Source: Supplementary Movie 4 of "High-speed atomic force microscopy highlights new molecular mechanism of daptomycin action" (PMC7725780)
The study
The authors use high-speed atomic force microscopy (HS-AFM), with electron and optical microscopy, to examine how the lipopeptide antibiotic daptomycin acts on bacterial-type membranes, including membranes rich in cardiolipin, a lipid linked to daptomycin resistance.

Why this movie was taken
There are no cells here. The sample is a lipid bilayer on mica, 20% cardiolipin (TOCL) and 80% POPG, at 37 °C in buffer with calcium. It was formed with a low daptomycin dose (below the minimal inhibitory concentration, MIC) already present, so both leaflets met the drug; the membrane then contained structures the paper calls toroidal pores. More daptomycin was then added to the solution, reaching only the outer leaflet (above the MIC). The single panel appears to be a surface rendering around one pore. No label is used: colour shows height, full colour scale 3 nm. It is a zoom from a 140 x 100 nm scan, 260 ms per frame; no clock or scale bar is visible in the frames seen, and many video frames are repeats.

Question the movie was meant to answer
Does the pore and the membrane around it change over time when extra daptomycin is supplied to one leaflet, and if so, how?

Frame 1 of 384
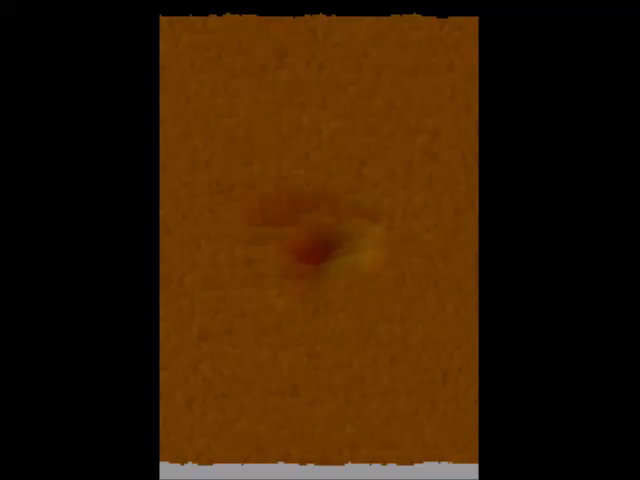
A single daptomycin-associated pore sits in an otherwise continuous, fluid bilayer of anionic lipids that mimics the plasma membrane of a Gram-positive bacterium. POPG supplies the negative headgroups that daptomycin binds through calcium, letting its acyl tail insert and the peptides oligomerise. Cardiolipin, with four chains and a small headgroup, favours curved monolayers; other work links it to resistance, possibly because it hinders the drug from crossing between leaflets. Here a low dose was present while the bilayer formed, so drug in both leaflets could help them bend into each other and line a toroidal pore. The extra drug reaches only the outer leaflet, testing whether one-sided loading enlarges, remodels or closes the pore.

At this moment the surrounding membrane is nearly flat and intact, with only fine roughness near the noise level. The pore appears as a compact depression flanked on one side by a slightly raised, crescent-shaped rim, with a shallower dip beside it. The raised lip probably reflects lipid curvature plus bound daptomycin, though its one-sidedness could partly come from tip scanning. Height alone cannot show that the depression spans the bilayer, since the tip may not reach the bottom of a narrow pore, nor can it identify individual drug molecules.

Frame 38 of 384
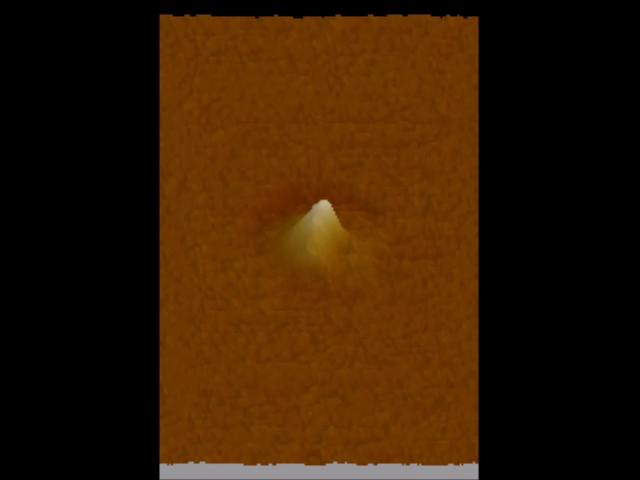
The pore fills from its centre and then builds outward above the bilayer. The depression first persists, becoming slightly rounder. Material next appears inside it as a small central bump while the floor becomes shallower, and one scan later the bump is a steep peak, high on the 3 nm scale but not yet off it. At 260 ms per scan, depression to peak takes about half a second. The raised rim beside the pore widens as the bump appears and is still present beside the peak, so the rim is not obviously drained to feed it. The surrounding bilayer stays flat, so the response is local.

The authors' caption describes this as material accumulating in the pore under the added daptomycin. In other model membranes daptomycin binds the surface within milliseconds but inserts with phosphatidylglycerol only over minutes (PMC12129450), so a half-second change is more likely a rearrangement of drug and lipid already at the pore edge than the full uptake of newly arrived drug. Outer-leaflet loading probably adds area and curvature stress that the curved, cardiolipin-containing edge relieves by gathering or bulging. An aggregate landing on the pore could look similar, and height alone cannot show whether the channel beneath has closed.

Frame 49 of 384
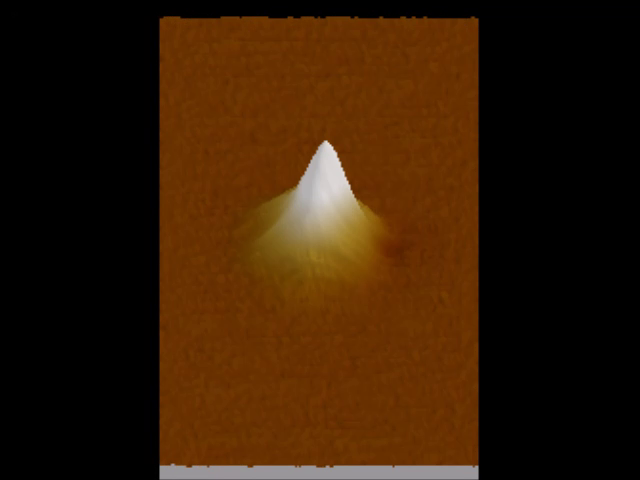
The former pore site keeps accumulating material, so the small bump was the start of a larger protrusion. Within one more scan its peak roughly doubles in rendered height and saturates the height scale, and its base spreads into a broad, sloping skirt more than twice as wide as the pore mouth, covering the old trough and most of the rim. A new shallow dip appears just beyond the rim side of the skirt, where the bilayer was flat or slightly raised before.

Continued growth at one spot argues against a single preformed aggregate landing at full size, though stepwise accretion remains possible. More material now stands above the bilayer than would be needed to plug the pore, so lipid or drug must have come from beyond the pore mouth: from the surrounding outer leaflet, from solution, or both. The dip could mark membrane locally pulled thin to supply it, or only the tip losing track beside a tall object. The rest of the bilayer stays flat and unbroken; its uniformly lower level is probably image levelling, not thinning. Tip shape widens the flanks, and height cannot distinguish a hollow membrane bulge from a solid drug–lipid cluster, or show whether the channel is sealed.

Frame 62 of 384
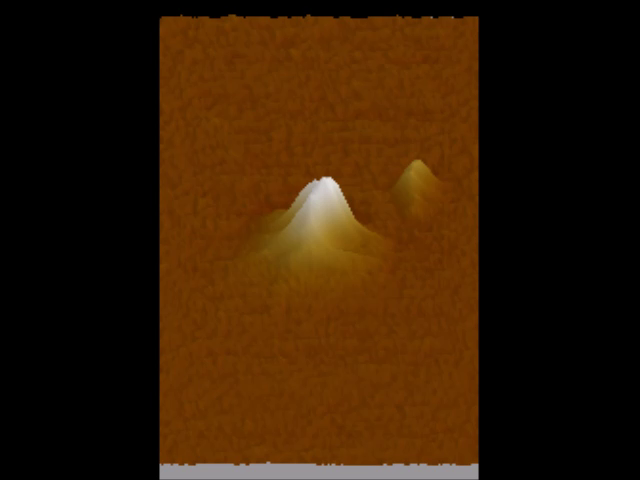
Material now appears outside the pore: a second, smaller protrusion stands on bilayer that was flat one scan earlier, with flat membrane between it and the pore. In the same scan the first protrusion has lost about a third of its rendered height, its sharp tip giving way to a blunt, double-ridged summit, and the dip at its edge has faded. The loss at the pore and the gain beside it fit material leaving the pore, and the authors' caption reads this moment, at 1.30 s, as material ejected from the membrane.

Daptomycin might do this by gathering phosphatidylglycerol and cardiolipin into drug–lipid clusters that the curved pore edge releases; in living Staphylococcus aureus the drug increases shedding of these lipids into the medium (PMC8226217). The frames do not show the transfer, since no bridge or intermediate position is visible within the 260 ms between scans. The new protrusion could instead be a drug cluster arriving from solution, or a local bulge of a loaded outer leaflet. The change in the first summit shows that it is not a rigid particle, or that part of it broke away.

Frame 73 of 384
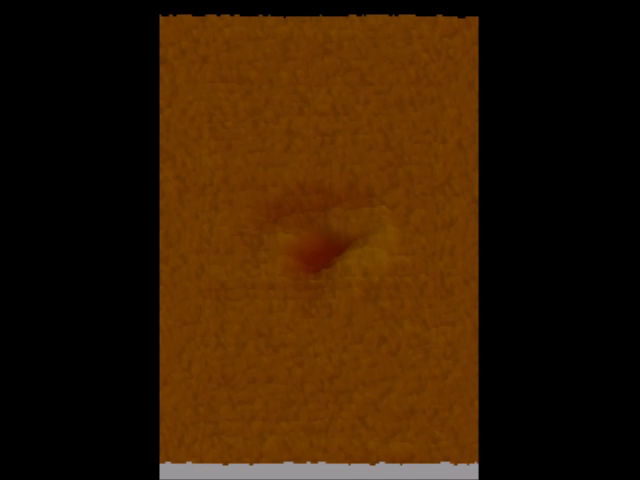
The pore is open to the tip again: both protrusions have gone, and a depression of nearly the same depth and mouth area as before lies at the original site, with a low raised rim along one side and a shallow trough beyond it. Its outline is now more elongated, drawn out toward the rim. The second site has returned to flat bilayer without a visible scar. The outward state lasted about a second, from the first bump to this scan, and the extra daptomycin has neither permanently sealed nor measurably enlarged the pore.

The recovered depth suggests that the curved edge survived underneath or re-formed readily. Two kinds of process fit the loss of both protrusions. Accumulated drug–lipid material may have left the surface into solution, as expected if the pore ejects it, perhaps helped by the tip sweeping off weakly held clusters. Or outer-leaflet bulges may have collapsed as drug and lipid spread back into the bilayer. The absence of residue or a thinned patch does not separate them, because a fluid bilayer could heal such a small patch between scans. Repeated cycles at the same pore would favour a pore-linked process.

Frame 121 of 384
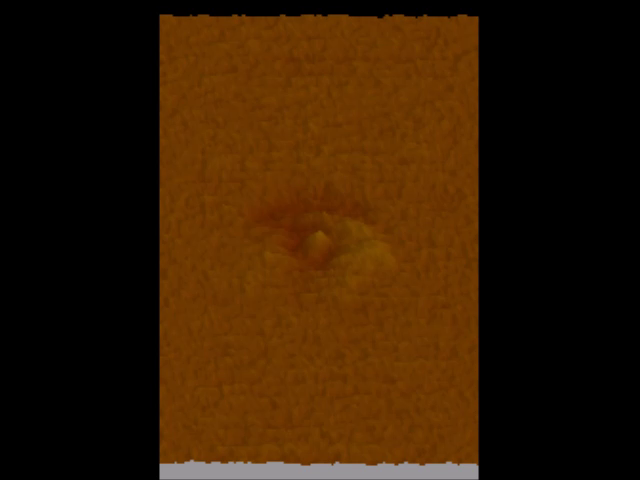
No new event occurs at the pore here: the small central bump is the first scan of filling shown again. After the protrusions vanished, the pore stayed open with an elongated mouth for two distinct scans, about half a second, and there the new record ends. The next images return to the opening state and repeat it down to the random fine texture of the surrounding bilayer, which differs between all genuinely separate scans. The recording has restarted, so this bump is not evidence that the pore fills a second time.

The new information is therefore the stability of the reopened pore. Across its two scans the depression keeps its depth and area, and the one-sided rim and the trough stay in place, while the mouth shifts slightly toward the rim. An edge that keeps its shape after losing so much overlying material is probably a persistent drug–lipid assembly. The authors' caption calls the accumulation cyclic; this record shows one turn of it, from open pore through filling to open pore.

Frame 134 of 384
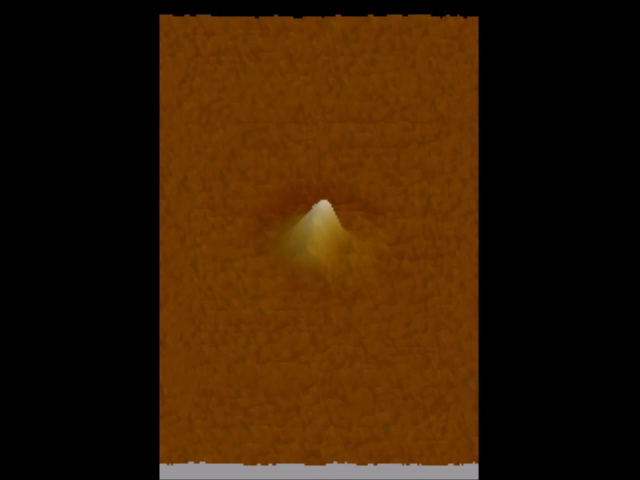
The pore again passes from a small bump to a steep peak, but this is the same step already seen, replayed, and it adds no second case. Seen a second time, it shows how the site fills. Between these two consecutive scans the remaining depression disappears completely, while the trough on the far side stays nearly as deep and the raised rim stays about as high beside the new peak. The peak is high on the scale but has not saturated it.

The material therefore probably does not come mainly from a collapse of the rim into the centre, since the rim would then sink. More likely drug and lipid already mobile in the outer leaflet gather at the pore edge within about a quarter of a second, or drug clusters bind there from solution. The surviving trough suggests that the wider membrane shape around the pore is not yet disturbed at this stage, so filling begins inside the mouth and only later spreads outward.

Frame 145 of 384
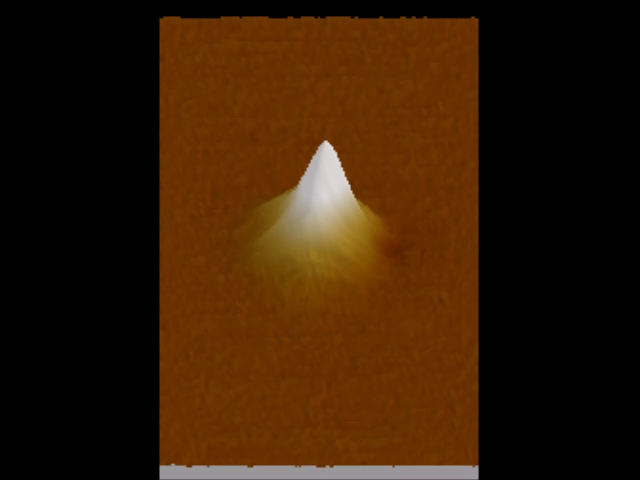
The replay has reached the largest state of the pore site: a protrusion that saturates the height scale, with a broad skirt over the trough and most of the rim. It matches the earlier passage exactly, including the dip beside the skirt and the texture of the flat bilayer, so it does not count as a repeat of the biology.

The image does sharpen the question of supply. The skirt is more than twice as wide as the pore mouth, though partly broadened by the tip, so refilling the pore cannot account for it. The bilayer level is lower by the same amount everywhere in the view, as expected from image levelling, and only the small dip could mark local thinning. A fluid bilayer could probably refill a patch this small by lateral diffusion within a scan, so lipid drawn from the surrounding outer leaflet would leave little trace. Daptomycin and lipid gathering at the stressed edge, or drug arriving from solution, both remain possible.

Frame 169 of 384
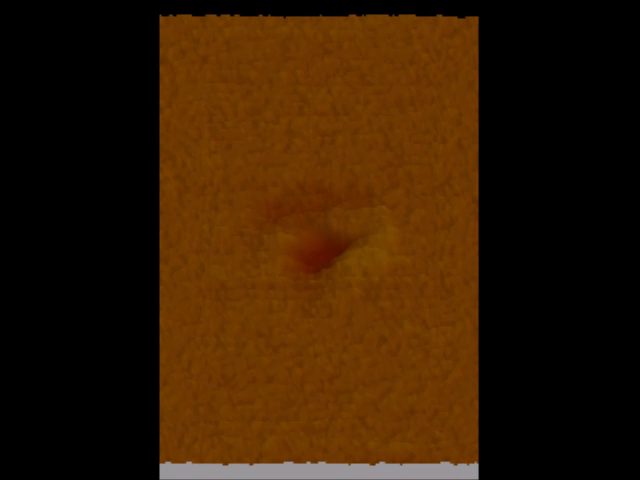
The pore reopens within one scan: the blunt, double-ridged protrusion and its smaller neighbour are both present, then both gone, leaving the elongated depression, raised rim and shallow trough. This is the same reopening shown again, so the movie holds one outward excursion. The return to the open state fits the authors' description of a cycle, but a second cycle is not recorded.

The end of the excursion is in two steps. The main protrusion first loses about a third of its rendered height as the neighbour appears, then the rest of it and the neighbour are lost together within roughly 260 ms. Material first moving out of the pore and then leaving the surface would give this order, as in the authors' ejection reading. Relaxation of stress across a fluid outer leaflet, or the tip sweeping away weakly bound drug–lipid clusters, would also remove both together. The pore outlasts the excursion with its depth kept, so filling does not seal it for good; without a scan series from before the addition, the movie cannot show that the extra drug set it off.

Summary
Daptomycin, bridged by calcium, binds POPG headgroups, inserts its acyl tail and oligomerises. Cardiolipin may stabilise the curved edge of a toroidal pore. In this cell-free bilayer, one pore fills with material, builds outward and reopens once. Eight consecutive 260 ms scans, each held for 12 video frames, span about 2.1 s. The pore is a depression with a one-sided raised rim at 0 and 0.26 s (frame 1). A bump fills its centre at 0.52 s (frame 25) while the rim stays in place, and becomes a steep peak at 0.78 s (frame 38). At 1.04 s a protrusion about twice as tall, with a base more than twice the width of the pore mouth, saturates the height scale (frame 49). At 1.30 s it is about a third lower and blunter, and a second, smaller protrusion stands beside it (frame 62). By 1.56 s both have gone and the pore is open, and it stays open at 1.82 s (frame 73 onward). The file plays this sequence four times; frames 97 to 384 add nothing new.

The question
Partly. With extra daptomycin supplied to the outer leaflet, the pore goes from a depression to a tall protrusion and back within about a second (frames 1, 38, 49, 73). The authors' caption describes a cyclic accumulation of material in the pores that seems to eject material from the membrane, and points to the second protrusion at 1.30 s. The frames fit that order, but show only one cycle and no transfer of material. The reopened pore keeps its depth and area, so it is neither sealed nor enlarged, though its mouth is more elongated. The movie does not show that the added drug caused this: there is no before-addition or no-drug record. The paper's movie of pure POPG with low drug shows mobile dimples and no comparable tall protrusion from them in the scans examined, but it differs in lipid as well as dose. Height cannot separate a membrane bulge from a drug–lipid cluster, or show whether the channel closed.

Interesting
First, the pore may work as an exit for drug–lipid material. The second protrusion appears in the scan in which the first shrinks, and both are then lost within one scan. In S. aureus, daptomycin increases shedding of phosphatidylglycerol and cardiolipin (PMC8226217). Confidence is high in the order, moderate to low in ejection, since tip removal or a cluster from solution would look alike. Varying tapping force and scan direction, and measuring lipid released into solution, would test it.

Second, the change is fast. Daptomycin binds surfaces in milliseconds but inserts with phosphatidylglycerol over minutes (PMC12129450), so a half-second rise probably rearranges drug and lipid already at the membrane rather than completing uptake of new drug. Confidence is moderate. Removing calcium or free drug after loading, while imaging the same pore, would show whether excursions continue.

Third, the one-sided rim and trough return after the excursion, and the rim persists through early filling. The pore edge may hold a lasting, asymmetric drug–lipid assembly. Confidence is moderate that the shape returned, low for the mechanism, since scanning can create asymmetry. Rotating the scan, and varying cardiolipin content, would test this.

